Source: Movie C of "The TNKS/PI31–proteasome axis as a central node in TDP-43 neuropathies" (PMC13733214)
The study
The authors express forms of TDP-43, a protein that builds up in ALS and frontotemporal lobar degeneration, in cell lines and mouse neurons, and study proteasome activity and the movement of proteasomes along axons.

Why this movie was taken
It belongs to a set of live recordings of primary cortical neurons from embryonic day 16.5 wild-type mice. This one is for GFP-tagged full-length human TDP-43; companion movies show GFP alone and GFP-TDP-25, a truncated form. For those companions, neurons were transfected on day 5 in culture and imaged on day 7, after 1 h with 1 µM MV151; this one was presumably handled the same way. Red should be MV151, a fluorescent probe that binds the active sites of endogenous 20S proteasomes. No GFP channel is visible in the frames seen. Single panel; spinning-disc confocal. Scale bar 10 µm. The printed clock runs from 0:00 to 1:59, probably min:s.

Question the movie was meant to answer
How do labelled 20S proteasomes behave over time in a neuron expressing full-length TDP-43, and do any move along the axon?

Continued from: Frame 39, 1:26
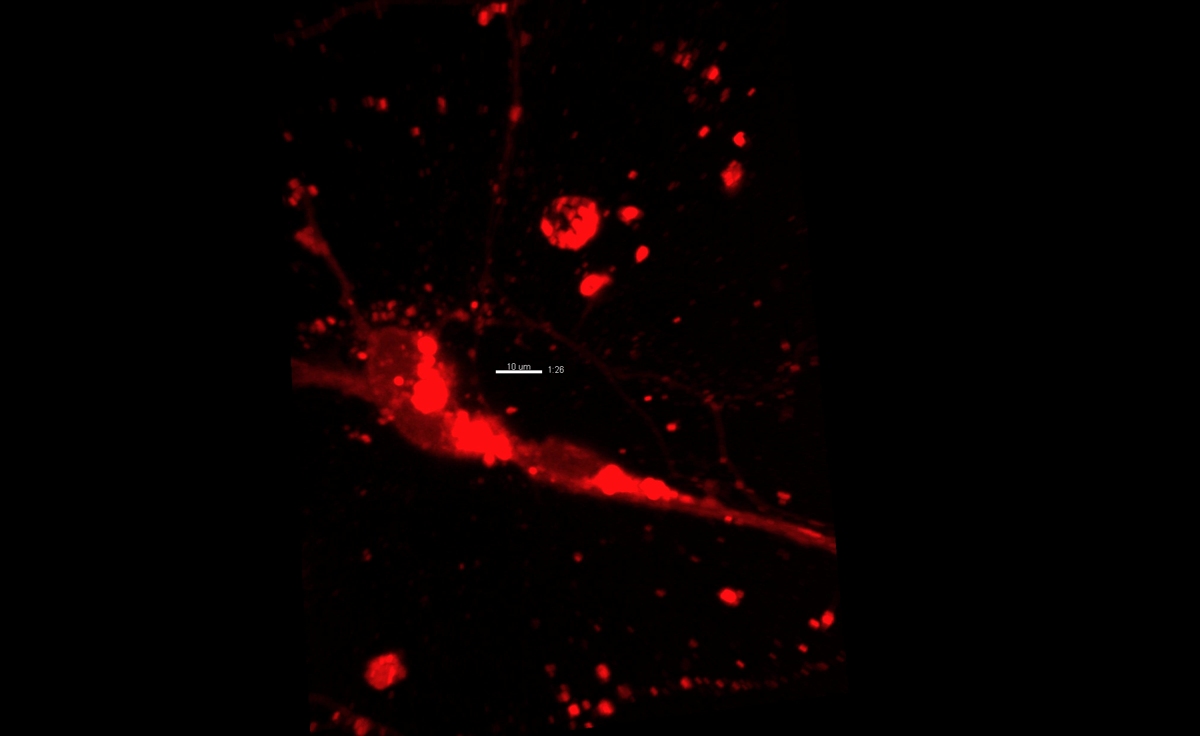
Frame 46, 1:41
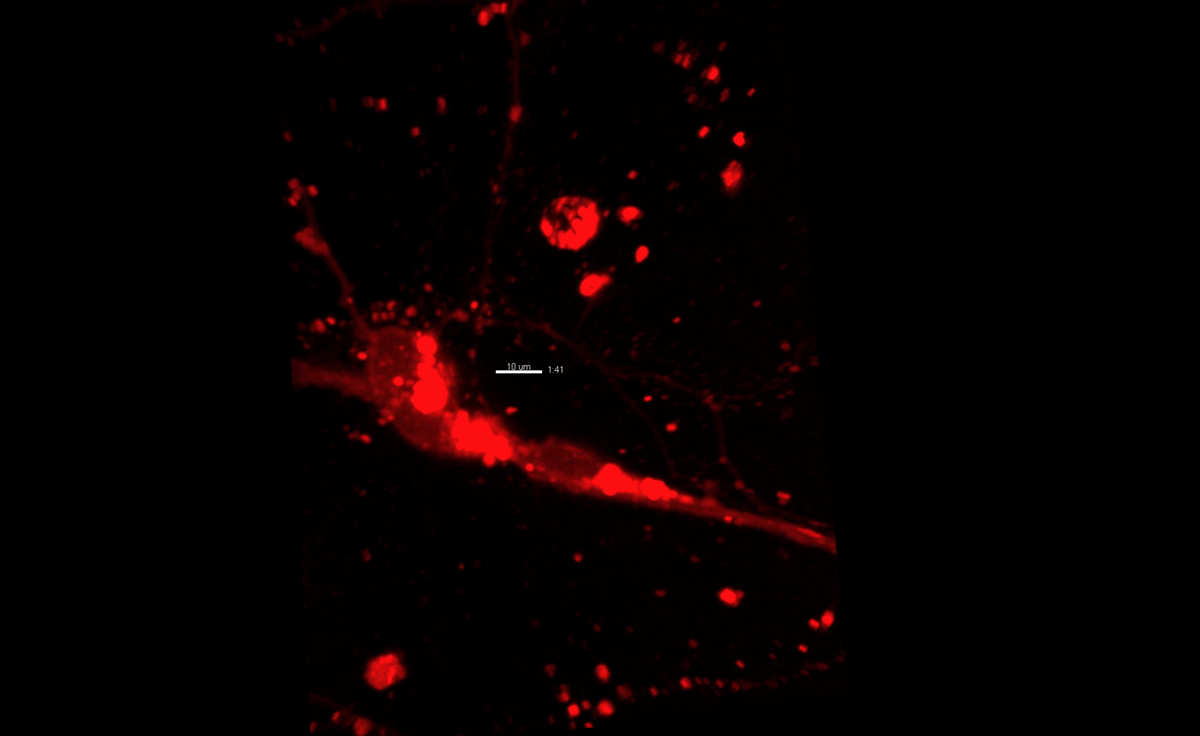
The labelled particle in the neck between the middle cell body and the next continues back toward the clump it left. It covers about another 1 µm, roughly half of it in the first four seconds at near 0.1 µm/s, then slows to almost nothing by 1:41. It has now given up about 2.4 µm from its furthest point. A reversal this sustained looks less like confined diffusion and more like a net backward pull. The pull could come from motors of opposite polarity winning a tug-of-war, or from a stretched tether or the surrounding cytoskeleton relaxing; the slowing fits recoil but also renewed obstruction. The neighbouring clumps and the fainter particle ahead stay in place, so a general shift of the cells does not explain it. The cargo may still be a lysosome.

The particle in the thin neurite draws slowly away from the bead where it had paused, about 1.4 µm in the same direction as before, near 0.1 µm/s. Leaving the bead shows that its stop was a pause and not a capture. The particles in the upper cell body and the thick process hold still, as do most beads.

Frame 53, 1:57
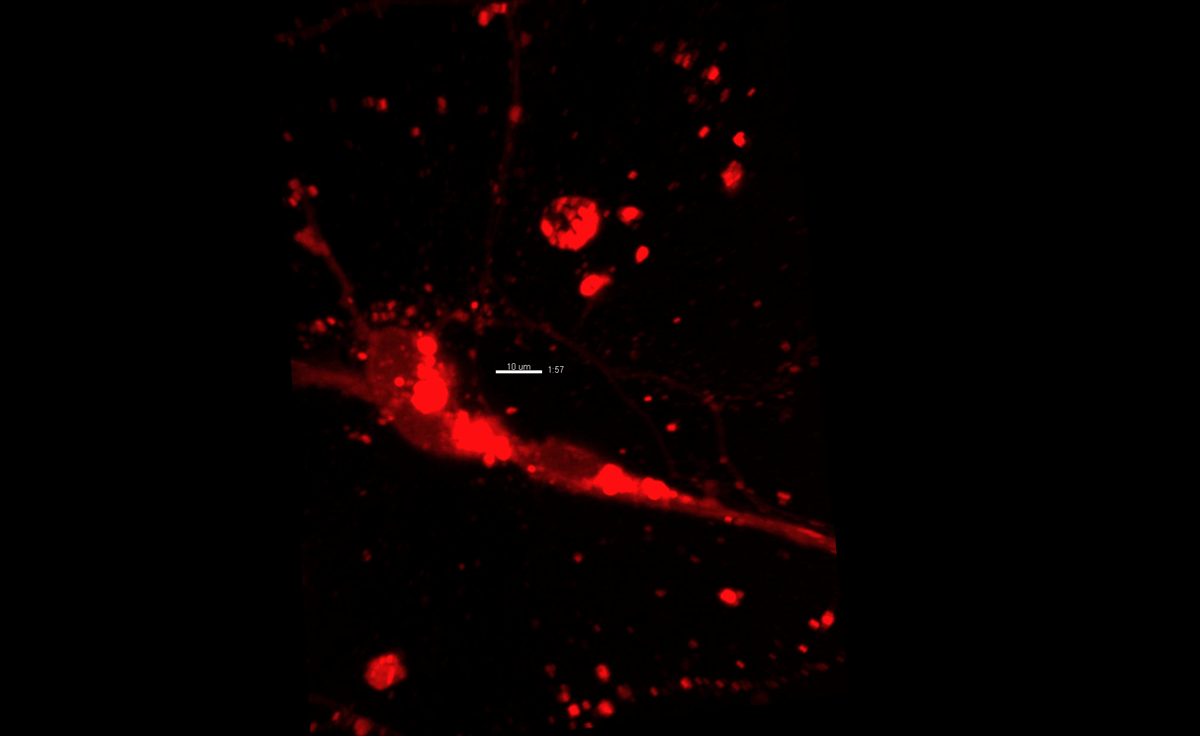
The particle in the thin neurite speeds up again, covering about 4.5 µm along the arch in 16 seconds, near 0.3 µm/s, in the direction it has kept throughout. Run, pause and renewed run the same way is the pattern expected of motor-driven cargo. A fainter spot probably moves the opposite way along the same arch, so traffic there may be bidirectional; it is close to the limit of detection.

The labelled particle in the neck between the middle cell body and the next creeps away from the middle cell's clump again, but regains only about 0.4 µm, gradually and without a burst like those seen earlier. A single relaxing tether would not readily push it forward again, so recoil alone now explains less. Opposing motors on one cargo remain plausible, but a movement this slow also fits hindered diffusion or shifting cytoskeleton.

The large perinuclear clumps stay anchored, so the whole cell has not shifted, and the particle in the upper cell body moves no more than about 0.3 µm. Most beads and the particle in the thick process do not advance. Whether TDP-43 contributes needs the companion recordings and visible GFP.

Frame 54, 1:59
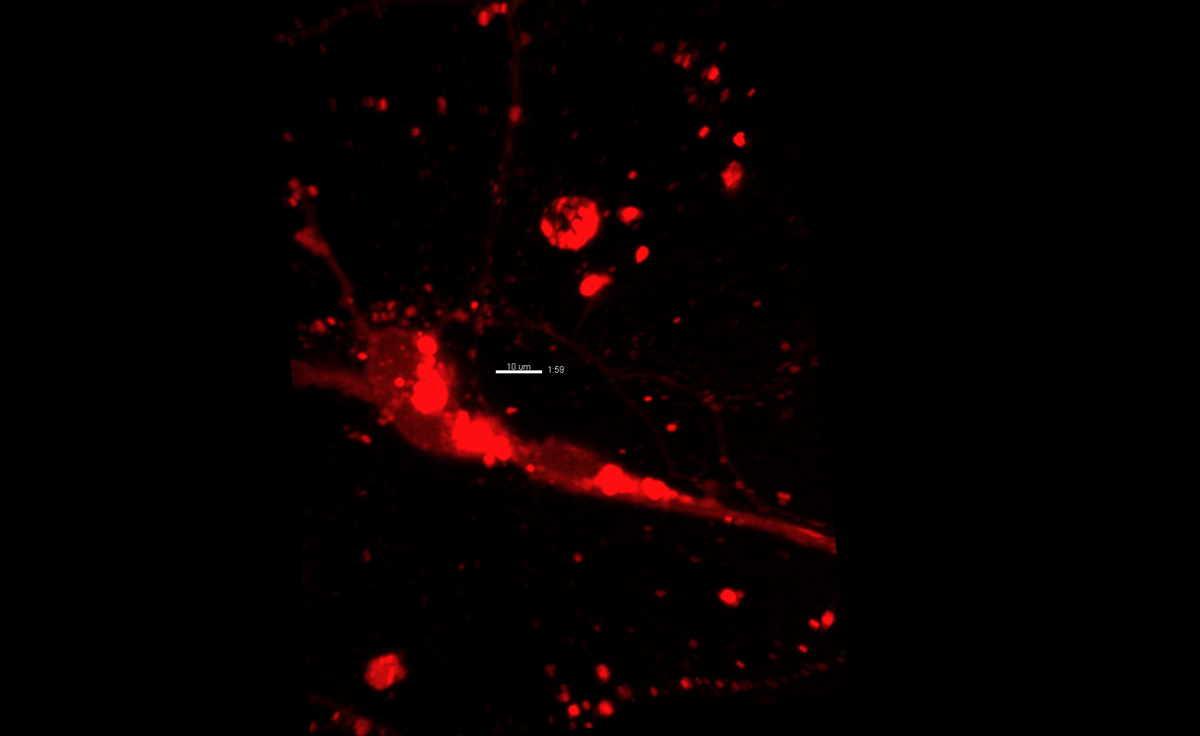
Most labelled material stays anchored to the end, while the particle in the thin neurite is still running, about 0.7 µm further in these two seconds at near 0.3 µm/s. The particle in the neck between the middle cell body and the next shifts back by at most about 0.3 µm, too little to count as another reversal. The particles in the upper cell body and thick process, the perinuclear clumps and most neurite beads hold their places.

Over the two minutes, the neurite particle covered roughly 33 µm in one direction, averaging about 0.3 µm/s with a pause at a bead and a passage through the branch point where it was hidden. That is sustained transport along a process, probably by motors, though the process is not proven to be an axon and its direction relative to the parent cell body is unknown. The neck particle moved a few micrometres, slipped back and partly recovered, as opposed motors or a tether could produce. Either cargo could be a labelled lysosome. Dispersed 20S proteasomes could also move unseen, and MV151's inhibition could affect transport, so this recording cannot show how full-length TDP-43 changes proteasome movement, but it does show that some MV151-labelled cargo still travels.

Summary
Neurons use 20S proteasomes to degrade proteins in the cell body and along their processes. MV151 should mark their active sites, although labelled sites are no longer active (PMC6438883). From 0:00 to 1:59, dim signal fills the connected-looking cell bodies and thick process, consistent with dispersed proteasomes. Large, saturated perinuclear assemblies remain essentially anchored.

One faint particle travels along a thin neurite that rises from beside the thick process and arches back above the cell bodies. It covers roughly 33 µm in one direction, averaging about 0.3 µm/s. It is hidden among branch-point beads at about 0:33–0:40 and nearly stops at another bead at 1:15–1:26, then runs on to the end.

A brighter, compact particle leaves the edge of the middle cell's assembly and enters the neck toward the next cell body. It advances in bursts of about 0.2–0.3 µm/s, broken by slow creep and a pause at 0:33–0:37, and peaks about 5 µm from its start near 1:04. It then slips back about 2.4 µm by 1:41, recovers slightly and ends about 2.5–3 µm from its start. A fainter particle ahead of it moves about 5 µm outward and stops without returning, so simple flow of the cytoplasm does not explain both. A particle in the thick process moves almost 2 µm outward by 0:18, returns almost 4 µm by about 0:50 and then stays. A particle in the upper cell body moves about 2.5 µm by 0:55, then nearly stops. Most beads do not travel.

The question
The movie answers this partly. Most MV151-labelled material is stationary, but a resolvable particle makes a sustained run along a thin neurite; 0:00, 0:17, 0:42, 1:10, 1:41 and 1:59 show its progress. Shorter, reversible movements occur in the neck and the thick process, and fainter spots near the limit of detection probably move the opposite way on the arch and on a neighbouring branch. Motors are the likeliest driver of the long run. The neurite is not identified as an axon, and its parent cell body is unknown, so the run cannot be called anterograde or retrograde. The signal could include lysosomes or trapped probe, and dispersed proteasomes could move unseen. Without visible GFP, no cell can be assigned as expressing full-length TDP-43, and this recording alone cannot show whether TDP-43 alters transport.

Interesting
First, each large assembly sits beside a probable nucleus, on the side facing the thick process. This might mark a centrosomal or lysosomal hub, or an aggresome. The placement is fairly clear but the identity is uncertain; LAMP1, γ-tubulin, ubiquitin and 20S-subunit staining, plus competition with an unlabelled proteasome inhibitor, would test it.

Second, parts of these assemblies look more separate by 1:26–1:59 than at 0:00, especially at the base of the thick process. They could be swollen vesicles or droplet-like bodies that rearrange slowly. Confidence is low, because the signal dims steadily across the whole field, probably by photobleaching, which would open gaps in saturated outlines without any movement; unsaturated z-stacks, membrane markers and photobleaching experiments would help.

Third, moving cargo and stationary beads share the same neurite: the running particle slows beside one bead for about ten seconds and then leaves it, while a separate beaded track away from the cell bodies shows no movement at all. The beads could be varicosities, stalled cargo or early degeneration. The pause is fairly clear and its cause is not; tubulin, synaptic, lysosomal and mitochondrial markers, with longer imaging of GFP-only and untransfected neurons with and without MV151, would separate these.

